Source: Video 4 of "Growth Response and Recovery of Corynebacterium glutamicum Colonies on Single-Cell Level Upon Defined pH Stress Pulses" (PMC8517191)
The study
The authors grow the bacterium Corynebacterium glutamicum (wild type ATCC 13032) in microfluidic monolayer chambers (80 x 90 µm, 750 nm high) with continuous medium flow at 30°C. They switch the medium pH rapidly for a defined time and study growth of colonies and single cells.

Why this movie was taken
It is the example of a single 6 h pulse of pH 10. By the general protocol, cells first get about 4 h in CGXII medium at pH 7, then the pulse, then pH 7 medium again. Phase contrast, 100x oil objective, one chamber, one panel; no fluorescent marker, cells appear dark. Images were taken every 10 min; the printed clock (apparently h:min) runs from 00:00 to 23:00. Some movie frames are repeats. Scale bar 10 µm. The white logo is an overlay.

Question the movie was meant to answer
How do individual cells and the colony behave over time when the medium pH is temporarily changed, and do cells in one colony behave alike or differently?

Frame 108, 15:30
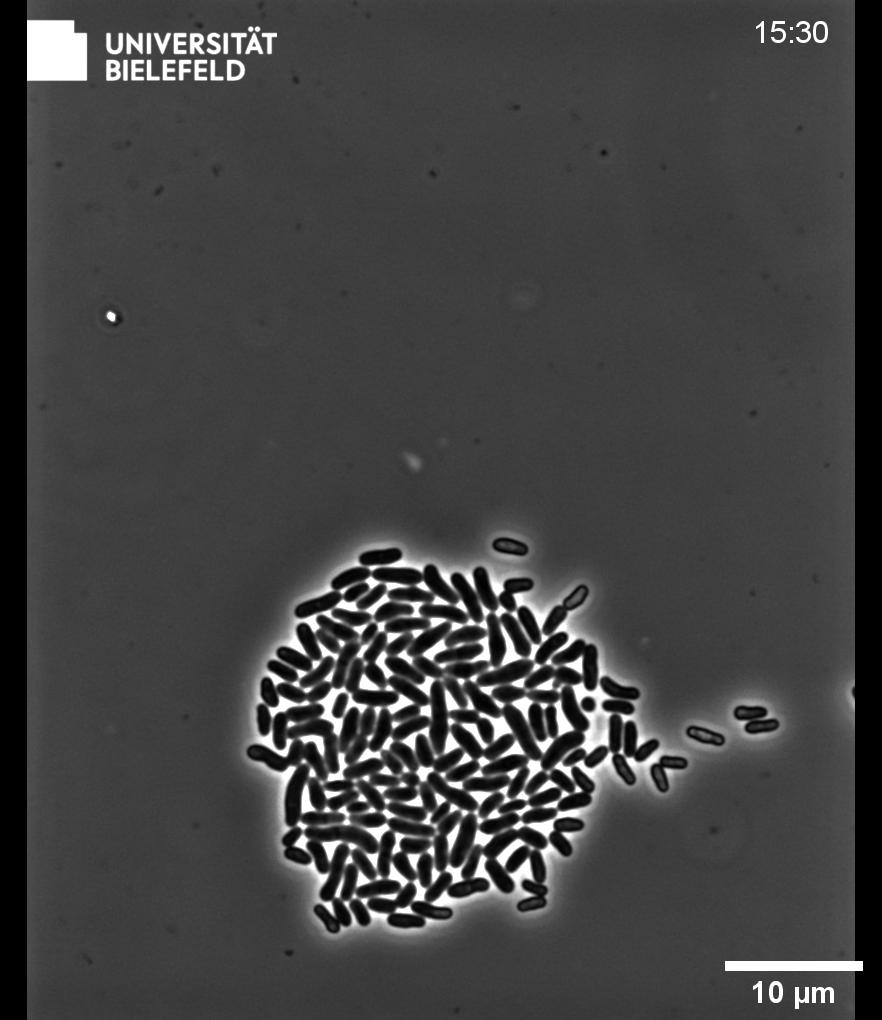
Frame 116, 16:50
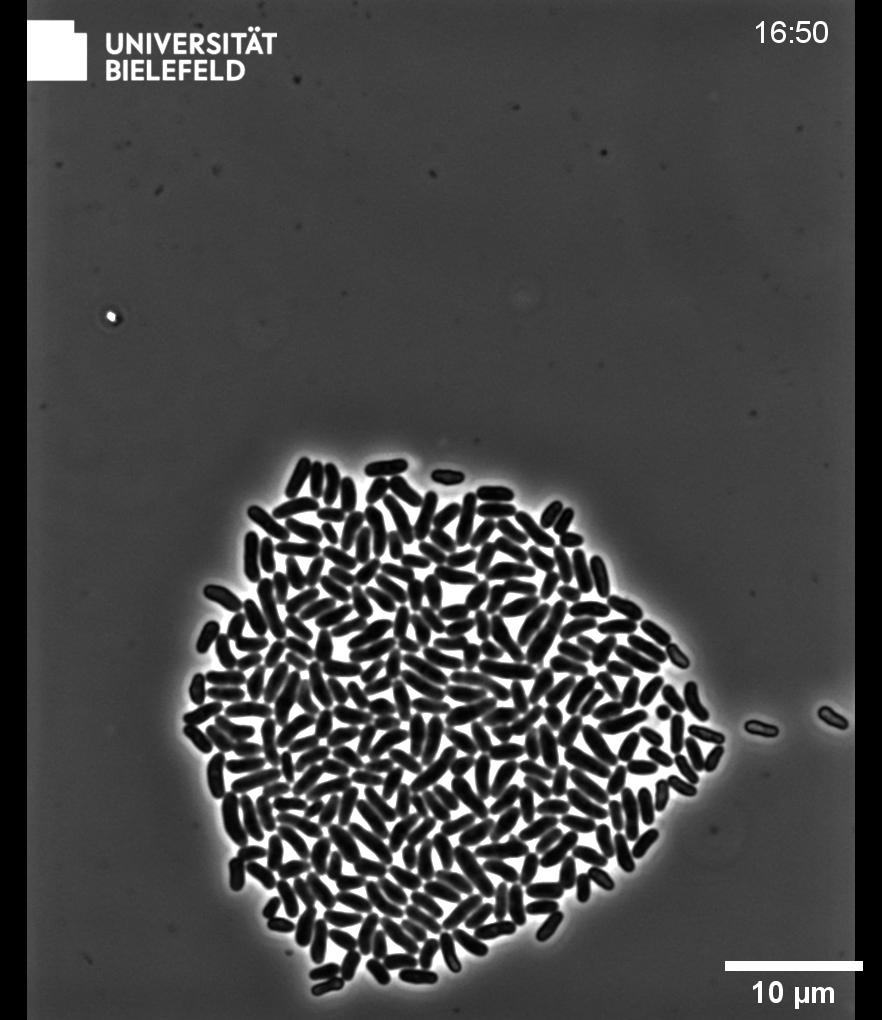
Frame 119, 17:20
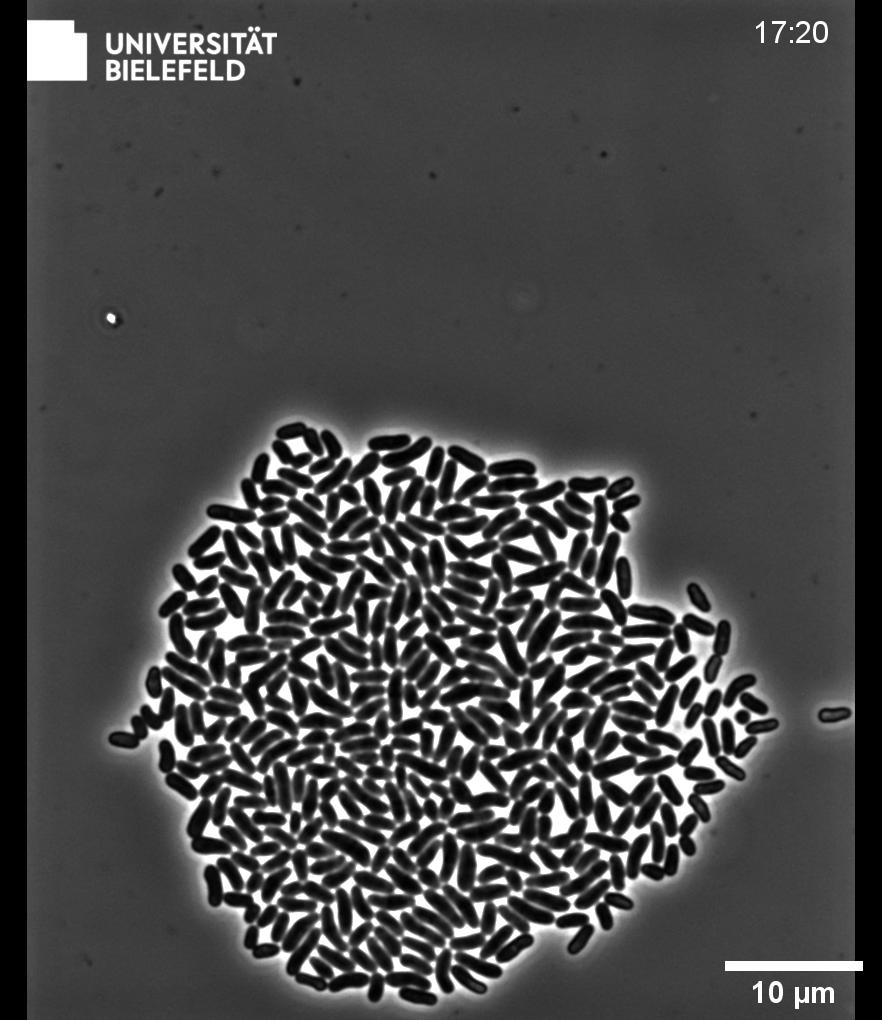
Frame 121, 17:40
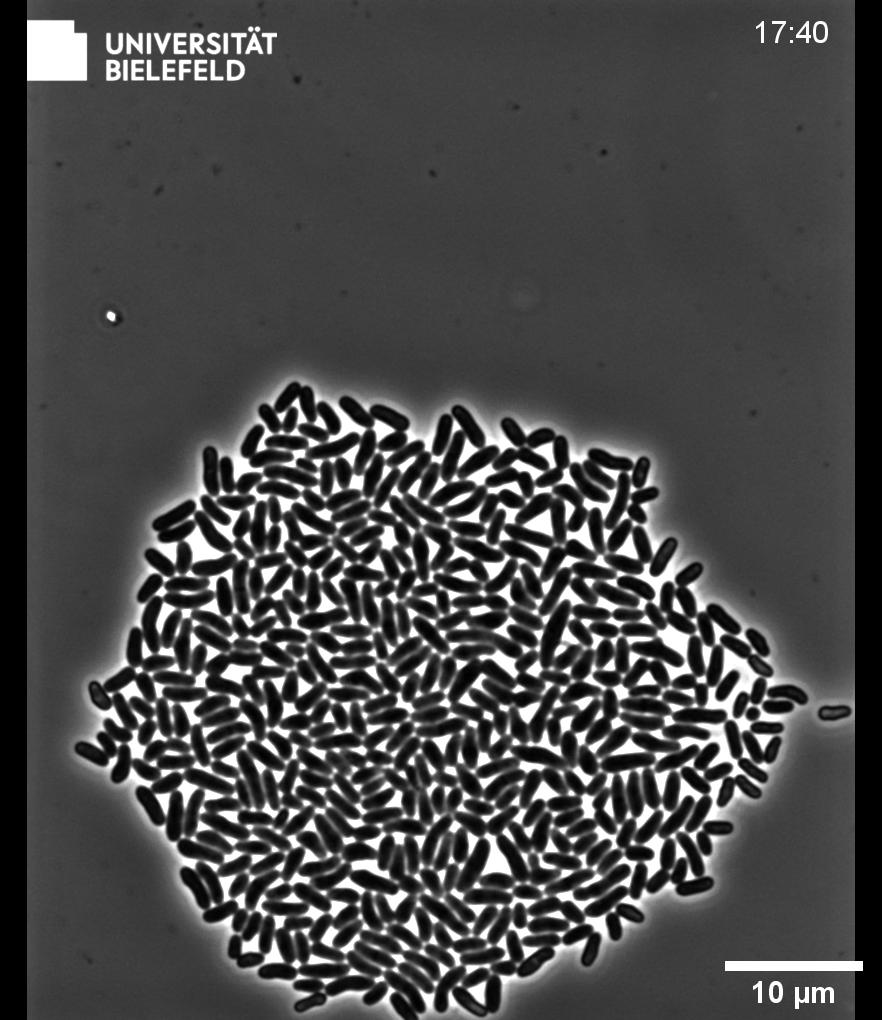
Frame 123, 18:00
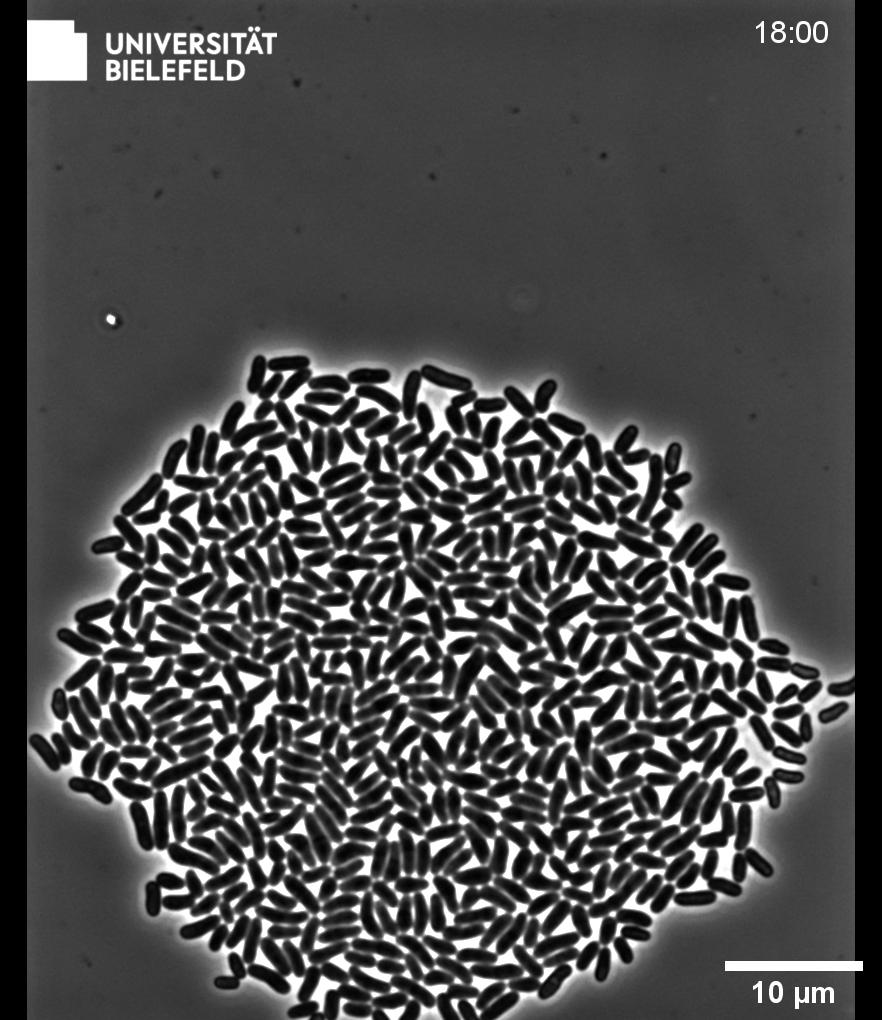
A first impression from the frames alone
Early restart by a small minority, while most dark, intact-looking neighbours do not grow. My notes record no growth until 10:00. By 10:30-10:50 four inner cells are lengthening, and fewer than ten of 84 cells followed to 11:50 gain more than a fifth in area. Projecting the 17:20 colony back at its measured rate gives founders equal to about one cell in seven, more if some restarted late. The slow gain in colony area until 14:00 is therefore mostly dilution by non-growers, not a long shared lag. Dark contrast does not predict restart, and inner position alone does not either. Inference: a hidden state at pulse onset (cell-cycle stage, cytoplasmic pH, energy, membrane integrity) or kinship may set the fate.

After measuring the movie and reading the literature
Few bacteria restart early after pH shock
In the one colony filmed, about 8 of 84 cells had resumed growth within two hours of a six-hour pH shock and about 13 of 84 within four, a mixed response that the paper already reports; the same recording is published under both a pH 5 and a pH 10 title.

Untested first: there is no independent 6 h chamber among the movies, no viability or pH signal, no blind scoring, and no individual tracking after 14:10. Cause and final fate are therefore open.

What is seen is a mixed restart. Colony growth stops at 04:00 and a contrast step at 10:10 marks the apparent return of normal medium. Of 84 cells, four inner ones are longer by 10:30-10:50, about 8 have gained a fifth or more in area by 11:50, and about 13 have grown about 1.5-fold or more by 14:10; many neighbours keep their size. Raw automatic counts are higher (13 and 26 of 89 objects) and were reduced by eye for mislinks. The first reader's observation stands, with two corrections. One cell lengthened during the pulse, so 'no growth until 10:00' is not exact. The projected 'one in seven' moves between 0.37 and 0.16 with the fitting window, and only the direct count supports a similar figure.

The finding is in the source paper. It describes immediate, delayed and non-growing cells; Table S1 gives 16 growing of 106 after 6 h at pH 10 and 31 of 113 after 6 h at pH 5. It reports unstained non-growers and cannot tell dead from dormant. Supplementary Figs S6-S8 show this condition but could not be viewed.

Videos S2 (titled pH 5) and S4 (titled pH 10) are the same recording: 134 of 134 frames match best at the same time, correlation 0.974. At least one title must be wrong. Short lag, immediate elongation and early divisions favour pH 5, while the 15% growing share is nearer the pH 10 table entry. I put pH 5 at 0.75. Until resolved, this movie should not be used as evidence on alkaline stress.

The proposed hidden state is only partly addressed. Contrast and length at 10:10 do not predict early restart; depth in the colony does at first, then fades. Growers as a group lost less length in the pulse (AUC 0.91, 6 vs 69; 0.85, 11 vs 69; 0.93-0.94 among inner cells). Yet 4 of 11 growers shortened, and 8 of the 12 largest gains were cells not seen to restart. The changes are small enough for optical drift to matter, and several measures were tried. This is a lead from one colony, not a mechanism. Blind length measurement in replicate chambers with known pH would test it.

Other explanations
1. One long shared lag. Against: 4 cells nearly double by 11:50 while many neighbours stay at 0.95-1.05x. 0.03.
2. A broad continuous spread of restart times, with most cells eventually growing. For: growers rise from 8 to 13, and the local colony rate climbs steadily to 0.49/h at 17:30. Against: the paper's non-growing counts. Not excluded by my tracking, which ends at 14:10. 0.2.
3. Central position. For: early growers lie deeper (AUC 0.79, p=0.007). Against: AUC 0.65 (p=0.09) by 14:10, and many inner cells do not grow. Contributory 0.25.
4. Cell size or cycle stage. Length AUC 0.55 early; length and area 0.64-0.66 by 14:10 (p=0.08-0.10): weak, not excluded. Division age, pole age and sister identity untested.
5. Artefact. For doubling and division: below 0.02. For the small length ratios in the pulse: a real concern, 0.35.
6. Growers carried in by flow. Against: the first four are inner cells followed through the pulse.

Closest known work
PMC8517191 (opened), the source and the only paper opened. Same: minority restart, variable lag, unstained non-growers. Left as new: the duplicated footage, and a tentative link between length change in the pulse and restart in one colony.
Seen as search abstracts only, not opened: PMC5007472 (propidium iodide perfusion in C. glutamicum); PMC4625966 (phase contrast cannot tell dead from viable non-growing cells); PMC11963536 (ageing and persistence); PMC2807442 (bulk pH homeostasis). Four searches are too few to claim absence from print.

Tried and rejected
Unscaled correlation of Videos 2 and 4 gave only ~0.25; fitting the ~7.5 px sideways shift gave 0.974. The first tracking script returned nothing and was split. Fixed non-growers plus one synchronous founder class does not fit well. Grey level and length at 10:10 do not predict early restart. Raw automatic counts were set aside for mislinks, by eye. Forward tracking lost some growers (20 and 28 among them), so it tests 11 of 13. Kinship, pole age and division age were not tested. Supplementary figures could not be displayed.

